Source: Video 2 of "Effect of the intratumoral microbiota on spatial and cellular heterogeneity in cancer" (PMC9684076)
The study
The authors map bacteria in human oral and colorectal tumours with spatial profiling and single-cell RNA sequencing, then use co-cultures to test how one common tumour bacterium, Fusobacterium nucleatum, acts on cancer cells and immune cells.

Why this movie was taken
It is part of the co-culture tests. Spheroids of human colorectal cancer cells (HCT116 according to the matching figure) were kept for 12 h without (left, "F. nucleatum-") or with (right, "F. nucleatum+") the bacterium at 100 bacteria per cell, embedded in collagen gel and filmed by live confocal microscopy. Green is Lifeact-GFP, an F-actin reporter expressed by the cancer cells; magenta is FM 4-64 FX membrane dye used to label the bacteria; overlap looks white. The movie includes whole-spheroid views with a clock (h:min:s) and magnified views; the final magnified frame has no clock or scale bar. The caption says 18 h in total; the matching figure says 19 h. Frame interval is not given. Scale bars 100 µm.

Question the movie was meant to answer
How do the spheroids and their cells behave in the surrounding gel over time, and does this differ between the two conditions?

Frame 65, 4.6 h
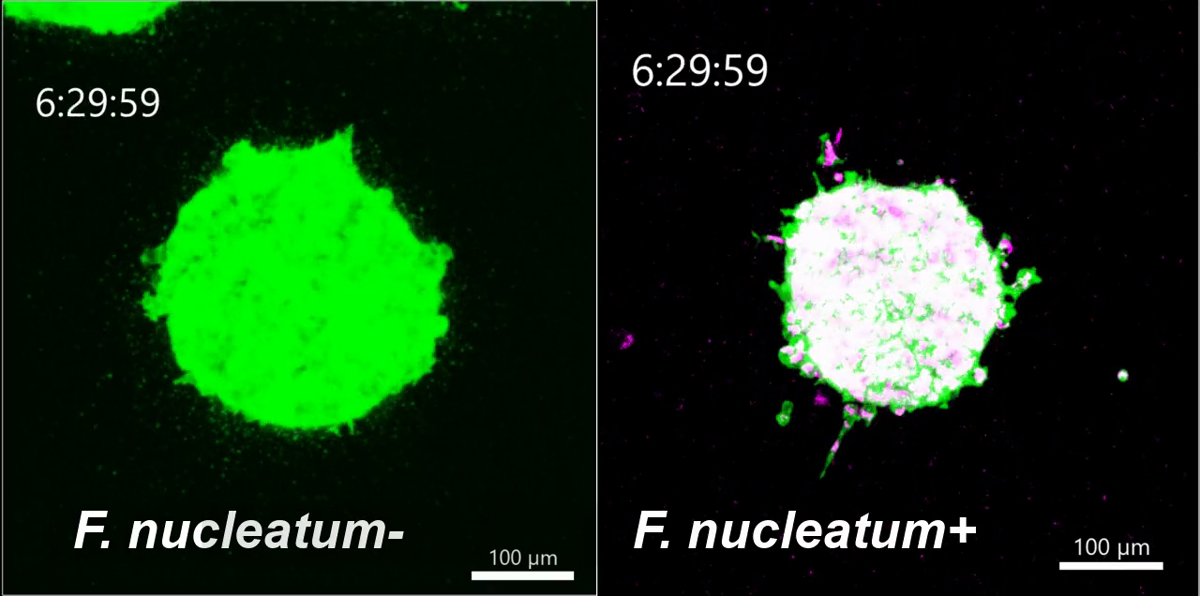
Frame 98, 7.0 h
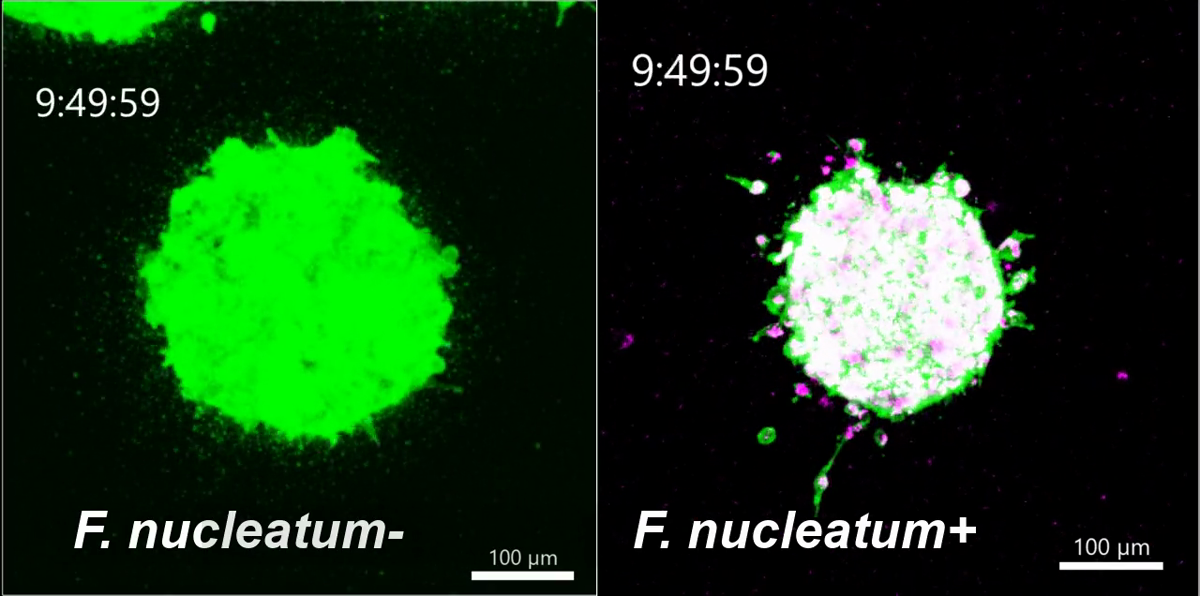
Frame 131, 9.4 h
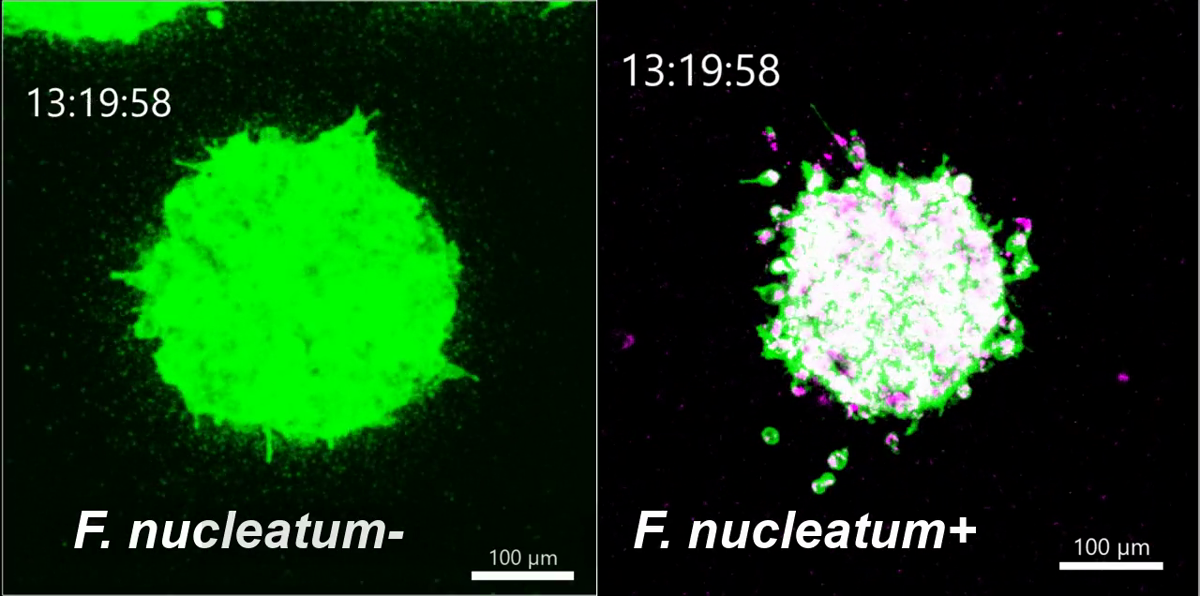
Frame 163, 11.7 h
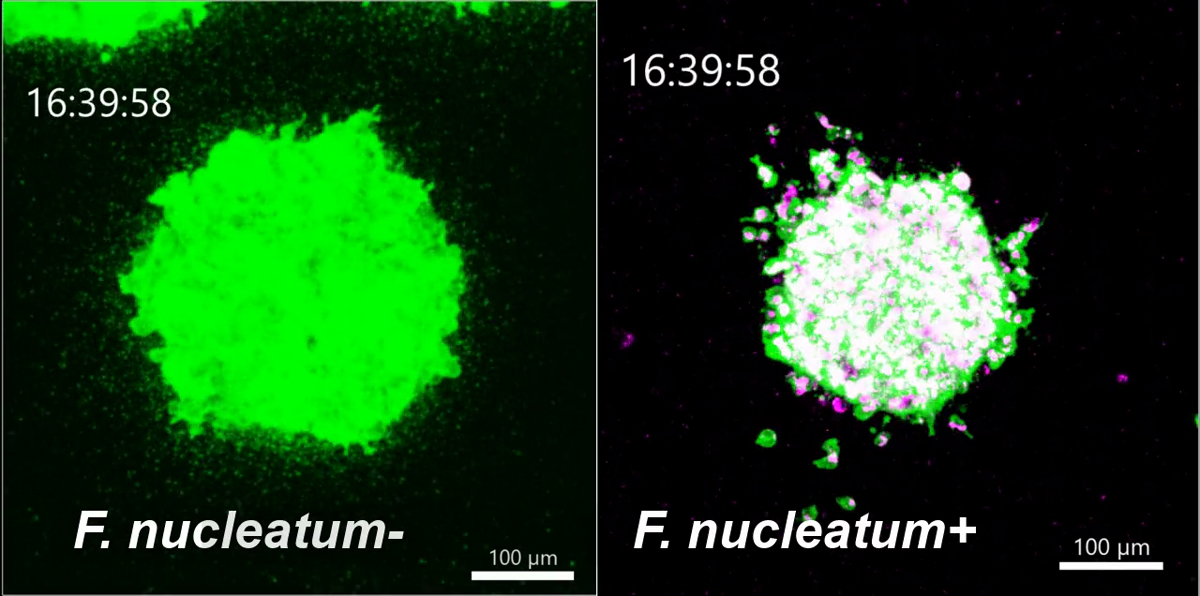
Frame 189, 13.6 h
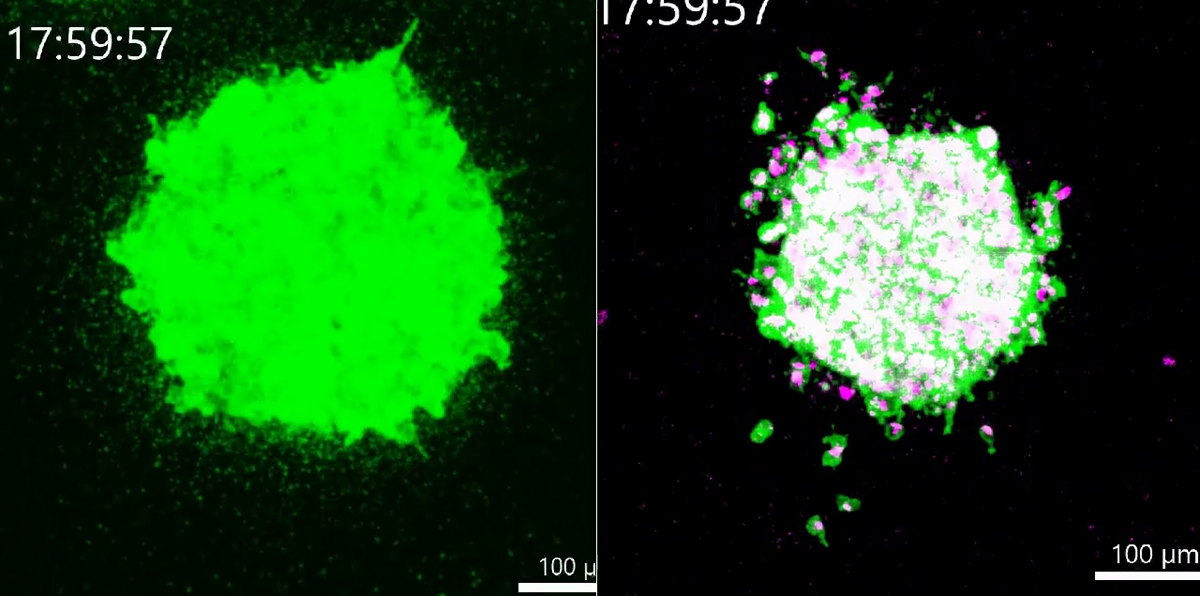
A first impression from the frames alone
The first cell to leave the infected spheroid carries little membrane dye. Frames show that the body separated by about 3:30, followed as the leftmost detached cell, is mostly a Lifeact outline with only small dye specks. The other detached cells nearby carry one or two compact clumps. Established: F. nucleatum-infected HCT116 cells secrete IL-8 and CXCL1, so a lightly loaded cell could respond to its neighbours. Inference: if dye clumps report bacterial load, escape need not be driven by the load inside the escaping cell. It could instead come from loss of adhesion by a loaded neighbour, from secreted factors, or from clearance or dilution of the load before or after leaving. The notes describe clumps in escapees but not this exception.

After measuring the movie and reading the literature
Some cells leaving infected spheroids carry little bacterial dye
In one Fusobacterium-treated human cancer-cell ball, 1 of 6-8 measurable escaped cells carried almost none of the dye that marks the bacteria, both as it left and afterwards, and two escapees in the mouse movie looked similar; the paper tracked escapees by that dye, so such cells would be missed or under-counted.

Colorectal cancer spheroids that have met Fusobacterium nucleatum shed single cells into collagen, and the authors describe the escapees as infected. The first reader noticed one nearly empty of the dye that labels the bacteria.

What could not be tested comes first. With one low cell in the human movie, load cannot be related to escape time or speed; cells that stay cannot be scored because the interior is saturated; and the dye, added to bacteria before co-culture, does not report living bacteria.

The exception itself is real. Among 6-8 separate detached objects per late frame it is the only dye-poor one, lowest at all four thresholds tried. Strong magenta covers 0-3% of it, once 6%, against 8-51% in the rest. It is not blank: specks persist. It leaves at about 3:10-3:30 and is followed without a jump. It was already poor before leaving: 0% in the visible protrusion, 1-4% in the freed body, 22-39% in the leader alongside. Loss after escape is therefore not the main reason.

Two mouse escapees are similar. One emerges dye-poor; the other falls from 4% to near zero after parting from a loaded partner, so loss or unequal separation is possible there. Late readings of 6% occur. Both leave late, so being first is not a property of dye-poor cells. Even in the human movie 'first' is local.

Uneven loading is the likeliest explanation (about 65%). The paper's own Extended Data Fig. 4g shows only about a fifth of HCT116 cells bacteria-positive at MOI 100 after 3 h, so lightly loaded cells are expected. Earlier clearance or unlabelled descendants remain possible. Why this cell left is unknown. IL-8 and CXCL1 secretion by infected HCT116 cells makes a neighbour effect plausible but untested. Against it, most escapees are loaded and the loaded leader travelled further than the low cell. The human control shed no object of this size in four frames; the mouse control shed a few.

The useful point is methodological. Escapees were tracked by dye outside the spheroid mask, and the counts are of positive cells. A dye-poor escapee is thus missed or under-counted, although this one is visible in the Fig. 4f inset. Segmenting the stored stacks on Lifeact and then reading dye per cell would give the missing fraction; mixing tagged infected and uninfected cells would test cause. The nearest opened paper is the source itself; load and invasion are already uncoupled between oral cancer lines. I rate this a new case of a known kind.

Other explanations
1. Cleared its load in the 12 h before imaging: not visible; about 15%.
2. Carries unlabelled bacteria (dye diluted by bacterial growth or lost): dye cannot exclude it; about 12%.
3. Lost load after leaving: a small decline is measured (1467 to 839) but the cell was already low; under 5%. For the upper mouse cell this or unequal separation from its loaded partner is a live option, since it falls from 0.04 to near 0.
4. Clump out of focus or beyond the stack: dye-poor for about 14 h while sharp in green, stack 70 um deep; raw stacks not available; under 3%.
5. Wrong cell or fragment: continuous track, about 19-22 um across, motile; under 3%.
6. Cause of leaving: ordinary shedding. Human control: no detached object of 90 px or more in four frames, only label text. Mouse control: a few dye-free objects, so shedding without infection is open for mouse.
Load may still aid escape: 5-7 of 6-8 human objects are loaded, and the loaded leader went further than the low cell from frame 36 to 134 (about 66 vs 45 um, one pair, leader continued as a daughter by eye).

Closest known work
NEAREST, opened: PMC9684076 (source). Same cell and experiment; already shows mixed positive and negative HCT116 cells (Extended Data Fig. 4g) but reports only dye-positive escapees. Left as new: escapees include at least one dye-poor cell per infected spheroid filmed, and the tracking is dye-based.
PMC11079022 (opened): HCT116; fractional infection by flow cytometry, IL-8 and CXCL1 secretion, and a statement that earlier work (Casasanta 2020, cited, not opened) tied these to HCT116 migration. Differs: no 3D escape or load per migrating cell.
PMC11402903 (opened): oral cancer line with more intracellular F. nucleatum was less motile and invasive. Differs: compares lines, not single cells.
Abstract only: PMC9257086 (uninfected neighbours extrude infected cells), PMC5336308 (bystander cytokines), PMC12848906 (paracrine effects of Helicobacter-infected cells), PMC5472791 (EMT cells aid neighbours).
Ten searches found no paper scoring load of single escaping cells from Fusobacterium-treated spheroids; the search covers titles and abstracts only.

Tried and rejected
Loss of dye after leaving as the main cause in the human cell. Threshold choice as the cause: the same cell is lowest at 60, 90, 128 and 170. Focus, stack edge and swapped identity. Green-to-magenta bleed: control-panel green pixels average 6-36 (high percentiles include overlay text), so this cell's mean of about 20 is near bleed level and only its specks count as dye. 'First to leave' as a rule: fails in mouse. Low cell faster than loaded ones: not supported, the loaded leader went further. Enrichment against cells that stay: cannot be run.

